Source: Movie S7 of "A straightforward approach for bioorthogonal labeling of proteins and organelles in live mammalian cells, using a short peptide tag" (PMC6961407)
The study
The authors add a 14-residue N-terminal tag (HA epitope, short linker, one non-canonical amino acid, BCN-Lys) to proteins in cultured mammalian cells. A tetrazine-conjugated dye reacts with BCN-Lys. They test the tag on markers of several organelles.

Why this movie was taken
It is a photobleaching (FRAP) experiment on the endoplasmic reticulum (ER). A live COS7 cell expresses the tagged ER marker ERcb5TM, labelled with TAMRA-tetrazine (single channel, greyscale). The authors note that this labelling method is known to give non-specific nuclear signal. Spinning-disk confocal, 37 °C; each frame is a maximum projection of 3 z-slices. A selected region, not marked in the frames seen, was bleached (405 nm, 100 ms) after 4 baseline time points (about 12 s according to the caption). Single panel; the clock runs from 0 to 2 min 11 s. Interval stated as 2 s (caption) or 1.8 s (methods). Scale bar 10 µm.

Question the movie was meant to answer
How does the marker's fluorescence behave over time, in the bleached region and in the rest of the cell?

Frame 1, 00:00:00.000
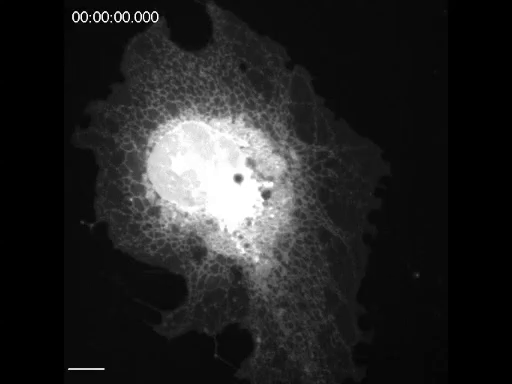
This COS7 cell carries its ER as one continuous membrane system, running from the nuclear envelope through dense perinuclear membranes to a thin tubular network in the flat periphery. The marker, ERcb5TM, is probably held in that membrane by a cytochrome b5-type C-terminal tail anchor, leaving its N-terminal BCN-Lys, and the attached TAMRA, facing the cytosol. In other cells, such proteins diffuse laterally through connected ER while the tubules themselves slide, fuse and rearrange. Bleaching destroys TAMRA fluorescence locally without removing the protein, so any recovery will report unbleached marker arriving from connected membrane, and loss elsewhere could reveal the pool supplying it.

The cell is now at its pre-bleach baseline. Its peripheral ER is intact, with tubules meeting at junctions to form polygons that thin out toward the spread cell margin. Membrane crowds around the nucleus, and a saturated mass beside it probably reflects stacked ER or heavy marker accumulation; clipping there would hide modest changes. Round dark bodies exclude the marker and may be vacuoles or lipid droplets. The nuclear signal cannot all be read as ER, because it may combine non-specific dye labelling with envelope membrane above and below. A faint haze between tubules suggests some soluble marker, residual dye or out-of-focus light.

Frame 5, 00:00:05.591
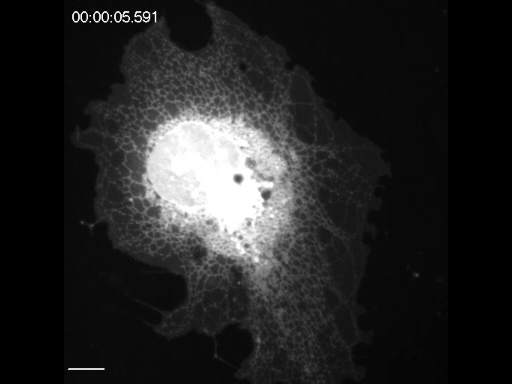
The ER holds its structure over these 5.6 s. Peripheral polygons keep the same layout, the dark bodies beside the nucleus stay in place, and no region loses fluorescence, so the bleach has not yet happened. The tubules look crisper, but this appears across the whole cell at once and is probably video encoding or focus rather than new membrane.

Brightness is not perfectly steady. The nucleus, the perinuclear ER and the ER beside it gain about 4-7%, and the clipped mass grows by about a third, while the thin periphery on the cell's wider side does not change. New marker would hardly appear this fast or in so graded a way; a slight shift of focal depth, felt most where the cell is thick, is likelier. The cell is therefore already an unsteady brightness reference before the pulse.

A steady pattern does not mean the marker is still. If ERcb5TM is diffusing through the membrane, labelled molecules leaving a tubule are replaced by identical ones, and the exchange stays invisible until bleaching makes one population distinguishable. Imaging itself causes no visible loss of TAMRA here.

The clock advances about 1.86 s per time point, so this is the fourth. If four baseline points were taken, the bleach should come next.

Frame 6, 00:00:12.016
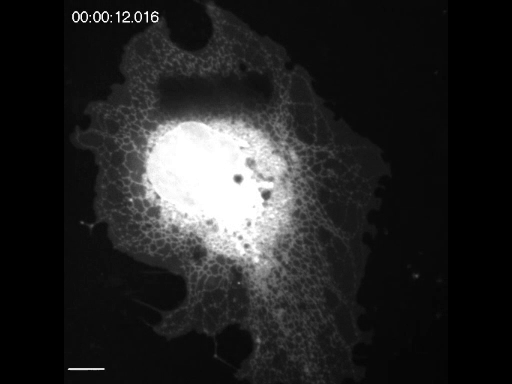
The bleach has destroyed TAMRA in a strip of ER roughly 30 × 10 µm between the nucleus and the cell margin. Its middle keeps under a third of its former signal and almost none of its tubule pattern, while bordering polygons remain bright and stop abruptly at the side edges. The membrane is probably still there, carrying ERcb5TM that no longer fluoresces. The side nearest the nucleus is less sharply bounded: marker may already be entering from dense perinuclear ER, or glow from that bright region may blur the edge. ER within a few micrometres outside the strip is also dimmer, relative to more distant ER, than it was before. Spread of the bleaching light or exchange of marker before this image could explain that. The haze between tubules is lost too, which argues against a large, freely soluble pool, since that should refill within seconds.

The nucleus has brightened towards saturation, but it is not alone: unsaturated ER around it gains 10-15%, and the distant periphery about 5%. Bleached molecules cannot supply that signal. A shift of focal depth, continuing the small rise seen before the pulse, is the likeliest cause; a brief cell-wide effect of 405 nm light on the dye cannot be excluded. Nothing here is peculiar to nuclear dye.

The 6.4 s gap is not a multiple of 1.86 s, so acquisition probably paused for bleaching; the caption's 12 s may mark the first post-bleach image.

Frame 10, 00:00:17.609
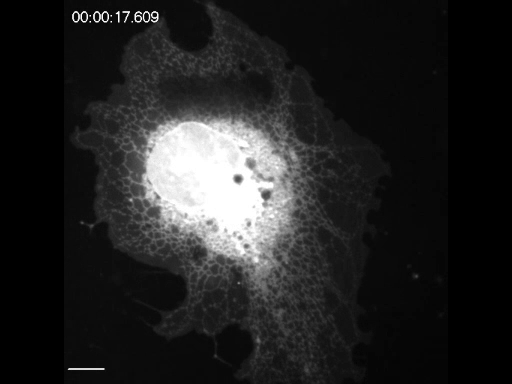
Unbleached ERcb5TM is beginning to enter the bleached strip, which shows that its membrane is still connected to the surrounding ER. The side edges have softened, and the middle of the strip rises from about 28% to 37% of its pre-bleach signal in 5.6 s. The middle remains darkest. This inward filling fits lateral diffusion along tubules, which must cover several micrometres by winding routes. A freely soluble protein would probably have evened out already. Signal also rises along the perinuclear side, the densest nearby source, though glow there complicates the reading. Polygons outside the strip keep their layout, so wholesale movement of tubules is unlikely to explain the gain.

The strip gains against a falling background. The rest of the cell, including the unsaturated perinuclear ER and the far periphery, gives back about 3-8% of its signal, and the nucleus comes out of saturation, revealing its rim. This is a cell-wide reversal of the post-bleach brightening, so it needs no special nuclear chemistry. Focal depth is the likeliest cause, with some imaging bleaching possible. The ER bordering the strip dims by nearly 10%, slightly more than elsewhere, as expected if it is exchanging marker with the strip.

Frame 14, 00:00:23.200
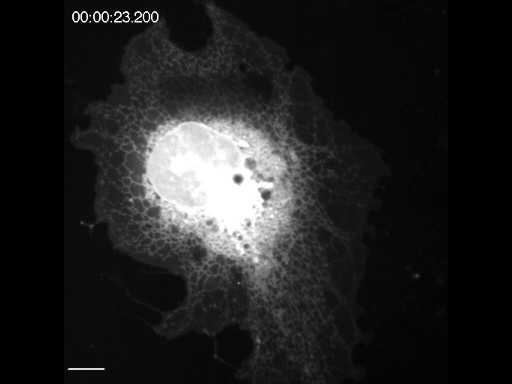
Unbleached ERcb5TM keeps spreading into the bleached strip, and the signal it restores is now taking the shape of ER. Along the perinuclear side, faint tubules and polygons are beginning to emerge where there was mostly smooth haze, so glow from the nearby bright region cannot explain all of the gain. The tubular framework therefore probably survived the bleach and is being refilled by diffusion. The middle has reached about 42% of its pre-bleach signal but still lags, as expected when marker must travel farther from unbleached membrane.

The flanking ER is not untouched. Membrane within about 4 µm of the strip now carries roughly 15-20% less signal than at baseline, and this deficit shrinks over the next several micrometres. Most of that gradient was present from the first post-bleach image, so it combines spread of the bleaching light with marker given up to the strip; these frames do not separate the two.

The nuclear interior continues to dim by a few percent and its rim stands out more, but perinuclear and peripheral ER dim as well. The nucleus is following the whole cell, which favours a change of focal depth over an effect confined to nuclear dye.

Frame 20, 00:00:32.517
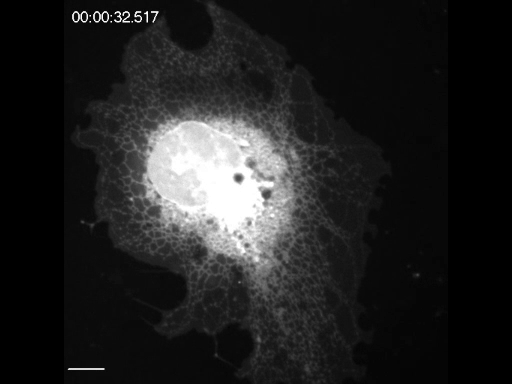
Unbleached ERcb5TM has now spread far enough to redraw the ER through most of the bleached strip. Tubules and small polygons can be followed from the perinuclear side toward the middle, where there was mainly dark haze 9 s ago, and the edges blend into neighbouring ER. This strengthens the view that the network survived and stayed connected. The gain is gradual: the middle stands at about half its pre-bleach signal. The end farthest from the cell margin's notch looks dimmest, but it held few tubules before the bleach and has regained about the same share of its own baseline. Covering the roughly 5 µm from the long edges in 20-25 s suggests, very roughly, an effective diffusion coefficient of some tenths of a µm²/s to about 1 µm²/s. That is close to the 1.3 µm²/s inferred for ER membrane protein spreading in other COS7 cells (PMC10432226).

The nucleus and the ER beside it dim by 3-9% over this interval, while the thin periphery on the cell's wider side brightens by about 7%. Neither imaging bleaching nor drainage into the strip can brighten one part of the cell as another fades, so a shift of focal depth dominates these small changes.

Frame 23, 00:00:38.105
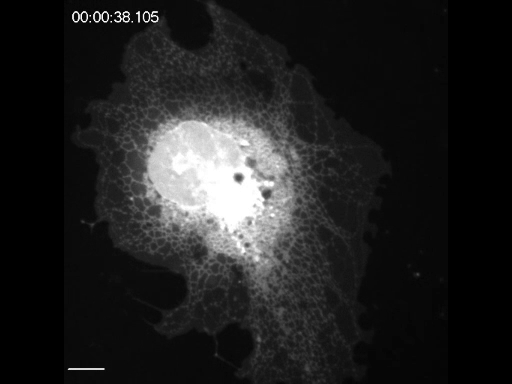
ERcb5TM is still refilling the bleached strip, but only slightly over these 5.6 s. The middle remains a shallow dark band, now closer to its flanks, with fine polygons visible across it. Diffusion alone predicts this slowing: as the difference between bleached and unbleached membrane shrinks, so does the net flow of fluorescent marker, even if each molecule moves as fast as before. It is too early to call the remaining deficit an immobile fraction.

The nucleus and the ER around it dim by about 5-7%, also on the side away from the strip, while the thin periphery on the wider side gains a few percent. Opposite changes in thick and thin parts of the cell fit a drifting focal depth rather than imaging bleaching, and they also flatter the strip's approach to its flanks.

Most polygons and the dark bodies keep their places, so refilling does not require obvious network remodelling. Beside one dark body, a bright elongated structure now resolves into two spots, probably because the focal plane has shifted or clipping has eased.

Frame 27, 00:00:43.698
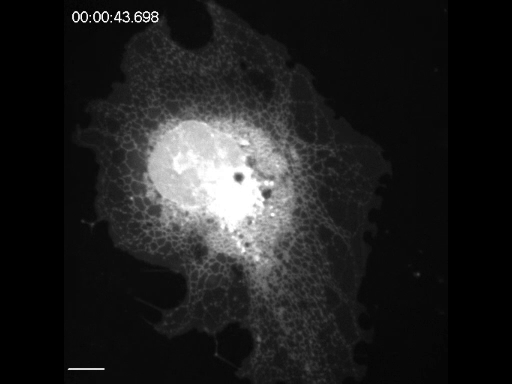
The bleached strip is still taking up ERcb5TM, but now very slowly. Its tubules and small polygons are slightly easier to follow across the middle, which remains a shade darker than the membrane on either side. About 30 s after the bleach, the middle carries a little over half of its pre-bleach signal, or about 70% when compared with its flanks. More than half of the loss relative to the flanks has therefore been made good, so a large part of this marker must be mobile in connected ER. The remaining deficit could be a slow or immobile fraction, or simply marker that has farther to travel, and a stable plateau is needed to tell these apart.

The nucleus and the ER around it dim by a further 6-9%, the clipped mass shrinks and the bright patch within the nuclear outline becomes better defined, yet the far periphery holds its level. A continuing shift of focal depth explains this pattern better than imaging bleaching, which should dim the periphery too.

Most polygons keep their layout. One dark body at the nuclear edge becomes smaller and fainter, probably because the focal plane moves off it, since its neighbours stay unchanged.

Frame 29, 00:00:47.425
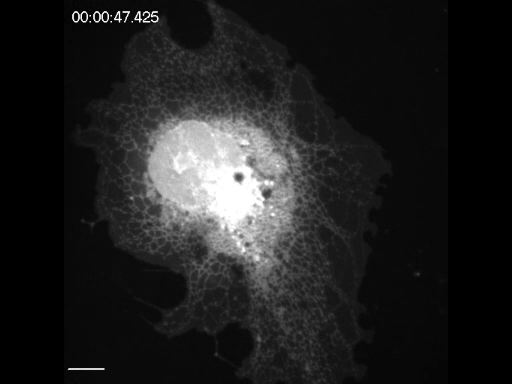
The bleached ER shows little further gain of ERcb5TM over these 3.7 s, and the middle stays a shade darker than its flanks. Marker is probably still diffusing both ways through the tubules, but so short an interval cannot show whether recovery has stopped. The remaining darkness is also an uncertain measure of immobile protein, because tubule density differs across the cell; the strip's own baseline, compared with nearby ER at the same focal depth, is the fairer comparison.

That caution matters now, because brightness elsewhere is moving faster than the strip. The nucleus loses about 6% and the ER beside it 7-9% in under 4 s, and the clipped mass shrinks and shows texture, while the wider periphery changes by only about 1%. Bleaching or drainage would be too slow and too even to do this; the focal plane is probably still drifting away from the depth at which the thick part of the cell is brightest. Polygons and dark bodies keep their places.

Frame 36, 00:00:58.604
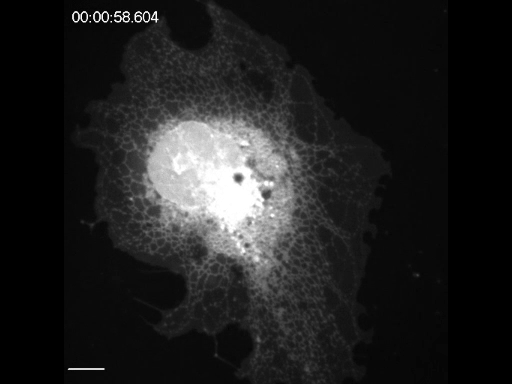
The bleached strip gains only slightly over these 11 s: its polygons run across the middle into the neighbouring network, leaving a faint darker band. Almost 50 s after the bleach, its middle carries a little under 60% of its pre-bleach signal, about three quarters of what its flanks retain. Recovery has clearly slowed, but a plateau is not established: a slow final phase, fed from more distant membrane, would look much the same by eye. Most of the marker seems mobile on this timescale, and the size of any immobile fraction remains open.

The nucleus and the ER beside it dim a little further and then recover, ending about 6% brighter than when the interval began, and the clipped mass regrows. Bleached dye cannot return this way throughout the thick part of the cell. The rebound therefore shows that most of the earlier dimming was a reversible shift of focal depth.

The dark bodies and most perinuclear polygons keep their places. Marker has thus redistributed through a framework that changed little, which favours movement within the membrane over movement of the membrane itself.

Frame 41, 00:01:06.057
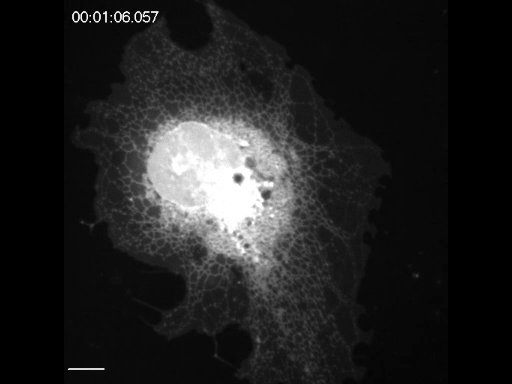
ERcb5TM enters the bleached strip only slowly now, with no gain obvious by eye over these 7.5 s. The small rise of about 4% in the strip is no larger than the rise around the nucleus, so it cannot be credited to recovery. The shape of the deficit is more informative. Marker fixed in place would leave a bleached imprint with its original sharp edges, whereas mobile marker smears the deficit into neighbouring ER. No sharp outline is visible, and ER within several micrometres of the strip remains dimmer, against its own baseline, than ER farther away. At the rough diffusion rate estimated earlier, about 55 s is enough to spread molecules over a distance similar to the strip's width. A large fixed fraction is therefore unlikely; a small one could be hidden by uneven tubule density.

The nucleus and the ER beside it brighten by another 6-11% and the clipped mass grows, while the thin periphery slips slightly. Focal depth is returning toward its earlier position.

The dark body at the nuclear edge, which had seemed to be fading, is visible again as a paler disc, as a change of depth would produce.

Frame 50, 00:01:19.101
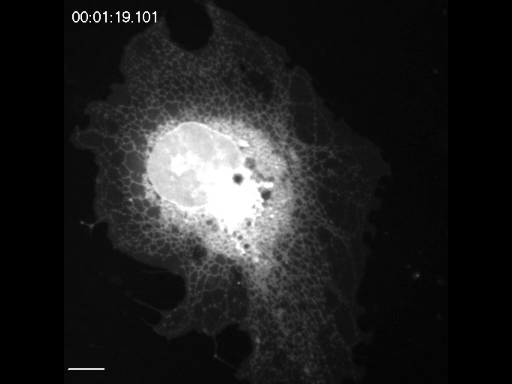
The former bleached strip stays close to the level of its surroundings over these 13 s, and its polygons run into the neighbouring network. At about 70 s after the bleach, its middle carries roughly 60% of its pre-bleach signal and about three quarters of what the flanks retain. Net flow of fluorescent ERcb5TM is now small, although individual molecules are probably still crossing the old boundary in both directions. A slow last phase or an immobile fraction could both explain what is missing.

The ER just outside the strip also remains below its own baseline, by about 20% within 4 µm and much less beyond 10 µm on the side where focal depth now matches the pre-bleach view. The strip is thus refilling toward surroundings that are themselves depleted, which is one reason it does not regain its former brightness.

The nucleus and the ER beside it rise by a further 4-8% as the wider periphery falls by about 8%, so focal depth is still shifting. The bright structure beside one dark body appears joined again, so its earlier splitting was a matter of depth rather than a structural change. Most polygons near the nucleus and the dark bodies persist.

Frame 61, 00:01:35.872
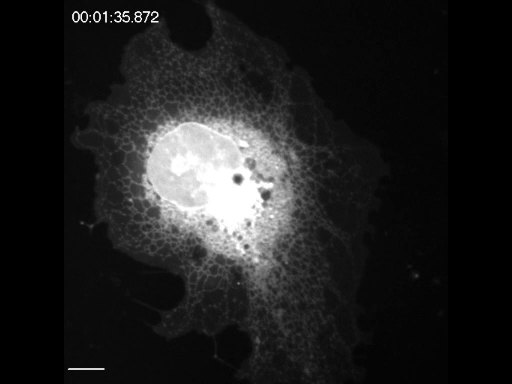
The ER shows little further recovery over these 17 s: about 85 s after the bleach, the former strip has gained only a percent or two of its baseline. Net exchange with its surroundings is now slow.

The balance is local rather than cell-wide. At the rough diffusion rate estimated before, ERcb5TM would by now have spread around 10 µm, comparable to the strip's width, but this cell is over 80 µm across. ER within a few micrometres of the strip still sits about 20% below its own baseline, and the deficit fades by roughly 10 µm. Bleached molecules are probably dispersing outward within this halo, although part of it was already there in the first post-bleach image.

The thin peripheral ER dims by about 10% on the cell's wider side, well beyond the strip, while the nucleus and perinuclear ER remain steady. Renewed local loss would not spare the strip while striking the far margin; continued shift of focal depth is the likeliest cause. The dark bodies and most perinuclear polygons stay in place.

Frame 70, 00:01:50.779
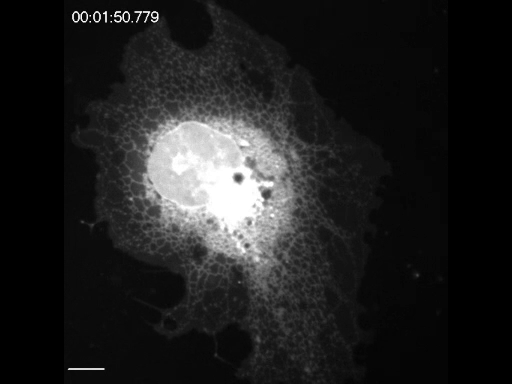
The ER's marker distribution changes little over these 15 s. About 100 s after the bleach, the former strip carries about 65% of its pre-bleach signal. Compared with its flanks it has crept up, to roughly 80%, from about three quarters at 58.6 s, when focal depth was similar. That is a slow final phase rather than a strict plateau. The nucleus and the ER beside it dim by 4-9% while the wider periphery brightens by about 11%, a focal shift again, and the large dark bodies stay in place.

The thin cell edge is active. In the narrow lobe beside the deep notch in the margin, far from the strip, a small dark spot opens at about 1 min 45 s and widens to about 3 µm by 1 min 51 s, excluding both ER tubules and the surrounding haze behind a faint, still uneven rim. It was absent at the earlier time with similar focal depth, so it is a real change in the cell. It may be a macropinosome, in which a fold of plasma membrane encloses fluid, or a gap opening in the thin lamella; a single channel without a plasma-membrane marker cannot decide. Its dark interior suggests that the haze is inside the cell, consistent with some soluble marker or residual dye. Its distance and the delay after the bleach make direct light damage unlikely.

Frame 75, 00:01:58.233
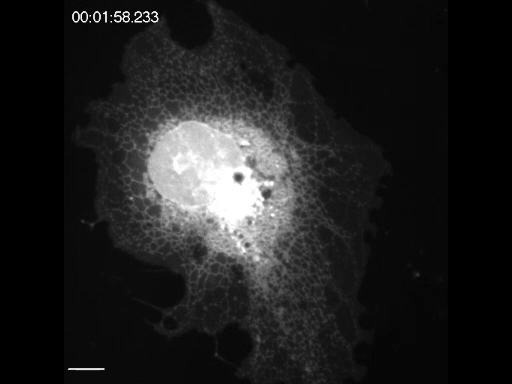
The former strip holds its level over these 7.5 s, about 105 s after the bleach, so any net flow of fluorescent ERcb5TM across its old edges is now small. Individual molecules are probably still exchanging. The nucleus loses about 5% and the ER beside it 8-9%, while the wider periphery gains about 6%, so the changes elsewhere again follow focal depth rather than imaging loss. Most polygons and the dark bodies stay in place.

The round compartment in the lobe beside the notch keeps widening, from about 3 to 3.4 µm, and becomes rounder, while its centre stays where it first opened. Growth from a small spot into a circle suggests that tension or pressure is shaping its edge. A gap in the lamella could do this: in endothelial cells, tunnels through thin cytoplasm open widely until a contractile cable around the edge restrains them (PMC5490010). A macropinosome or vacuole could also round up as it fills, since newly formed macropinosomes in other cells are irregular and later become round (PMC8590015). The surrounding ER shows no obvious retraction, which suggests a local event at the cell edge rather than general damage.

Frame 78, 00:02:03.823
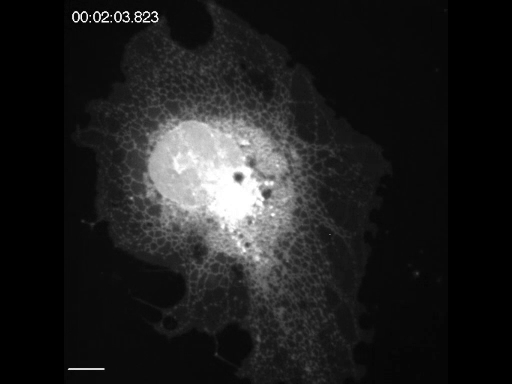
The bleached strip shows no visible change in marker over these 5.6 s. About 110 s after the bleach, its polygons stay continuous with neighbouring network, and fluorescent and bleached ERcb5TM are probably trading places across the old edges with little net flow. The nucleus and the ER beside it, however, dim by about 6-9%, while the strip and the wider periphery hold their levels. Such a patchy and rapid loss repeats the fading and rebound seen earlier and points to focal depth rather than to bleaching by imaging.

The bright, irregular patch within the nuclear outline becomes more sharply defined as the nucleus around it dims. It could be ER or a fold of the envelope lying over or under the nucleus, or non-specific dye held in a nuclear structure such as a nucleolus; this projection cannot tell them apart.

The round compartment beside the notch reaches about 3.6 µm, its widening nearly finished. Its interior is now close to the darkness outside the cell, so little labelled cytoplasm can lie above or below it. That fits a gap through the lamella, or a vacuole filling nearly the whole thickness of this thin edge.

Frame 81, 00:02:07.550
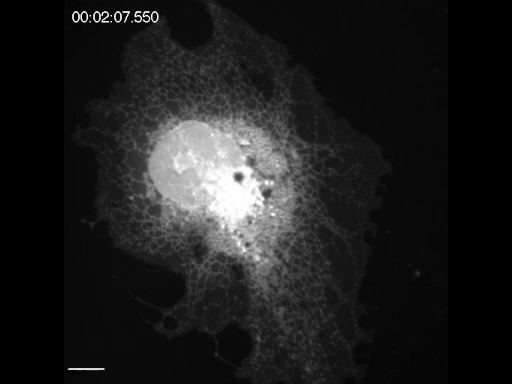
The former strip keeps its polygons and its continuity with neighbouring network over these 3.7 s. About 115 s after the bleach, ERcb5TM is probably still exchanging through these connections, with no net gain visible.

The thick centre of the cell fades further. The nucleus loses about 7% and the ER beside it about 8%, and the clipped mass shrinks by nearly half, opening into separate bright pieces, while the wider periphery loses only about 2% and the strip about 3%. This is well above frame-to-frame variation. Because the nucleus and thick ER fade together, it does not report a nuclear event; as in the earlier, reversed episode, focal depth is the likeliest cause, and the pieces suggest that the mass is a cluster of membranes rather than one uniform block.

The polygons around the nucleus, the dark bodies and the paired bright spots keep their places, so the membrane framework is nearly still on this short timescale. The round compartment beside the notch has stopped growing, at about 3.6 µm, which leaves its identity as a macropinosome or a gap in the lamella unresolved.

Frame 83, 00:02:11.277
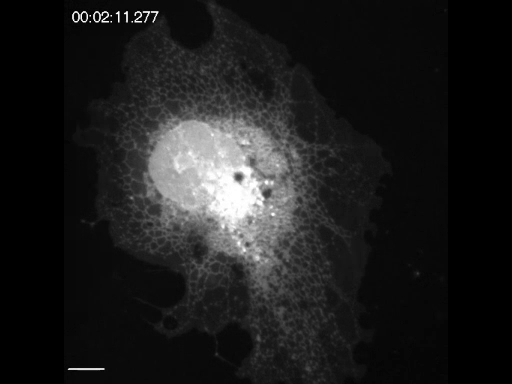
The ER ends the movie with the former strip largely, but not fully, refilled. About 2 min after the bleach, it carries polygons continuous with its flanks and shows no sharp-edged imprint, yet it holds only about 60-65% of its pre-bleach signal and stays somewhat below what its flanks retain. Most ERcb5TM therefore returned by spreading through connected membrane, mainly within the first 30-50 s and more slowly afterwards, while the surrounding network largely kept its layout. The missing signal reflects flanks that are themselves depleted, changes of focal depth, some imaging loss and possibly an immobile fraction; the movie cannot divide it among them. This mobility suggests that the tag and TAMRA leave the protein free to diffuse, although without a differently labelled control it cannot show that they do not slow it.

The nucleus and the ER beside it dim by a few percent more over these last 3.7 s, while the wider periphery is steady. Throughout the movie the nucleus rose and fell with the unsaturated ER nearest it, so its brightening after the bleach need not come from a separate nuclear dye effect. The round compartment beside the notch persists unchanged, so its identity stays open.

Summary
The ER of this COS7 cell is a continuous membrane, and ERcb5TM, probably tail-anchored in it, spreads by lateral diffusion. The network is intact at baseline (0–5.6 s). By 12.0 s a bleach has silenced TAMRA in a strip of about 30 × 10 µm between nucleus and margin, leaving some 28% of the signal in its middle. Unbleached marker enters by 17.6 s, outlines faint tubules by 23.2 s and brings the middle to about half its baseline by 32 s. Recovery slows from 38 s and creeps on to about 65% near 1 min 50 s. Most polygons keep their layout, so marker moved through a framework that changed little.

The nucleus brightened after the bleach, dimmed to about 50 s, rebounded to about 1 min 35 s and dimmed again to the end. Unsaturated ER beside it did the same, often while the thin periphery on the cell's wider side changed in the opposite direction, and the image drifted in step. Changing focal depth is therefore the likeliest cause, and also explains the "fading" dark body and splitting bright spots.

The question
Largely answered, except for the immobile fraction. In the bleached ER, fluorescence falls to about 28% of baseline, returns with a half-time of roughly 15–20 s, and reaches about 65% of baseline, or about 80% or slightly more of what the flanks retain. At similar focal depth, the strip still gained on its flanks between 58.6 s and 1 min 50 s, so a slow phase follows the fast one. The membrane is connected and the marker largely mobile, at a rate compatible with the 1.3 µm²/s inferred for ER membrane proteins in other COS7 cells (PMC10432226). The dim patch at the end farthest from the notch held few tubules at the start and recovered like the rest, so it is no evidence for immobile protein. Outside the strip, ER within a few micrometres loses about 15–20%, fading by roughly 10 µm. Farther away, signal changes are mostly reversible and follow focal depth, so imaging loss is probably modest but cannot be stated exactly. The clipped perinuclear mass cannot be judged.

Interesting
1. A dark, rimmed compartment opens as a small spot in the lobe beside the lower notch at about 1 min 45 s, grows to 3.6 µm by about 2 min and then stays constant. Its interior is nearly as dark as the outside of the cell. It could be a gap in the lamella or a macropinosome. The event is fairly certain, its identity is not. Fluid-phase dextran with a plasma-membrane marker would distinguish them.

2. A shallow deficit surrounds the strip from the first post-bleach image. It may be spread of the bleaching light, marker exchanged before that image, or both. Confidence in the deficit is fairly good, in its cause low. Bleaching a fixed cell would show the light spread alone.

3. The haze between tubules was lost in the strip and refilled with about the same time course as the tubules, instead of within seconds. It is therefore probably out-of-focus ER or membrane-bound marker more than a soluble pool. Confidence is moderate. A plasma-membrane marker, untagged cells given dye, and FRAP of the tubule-poor margin would test this.

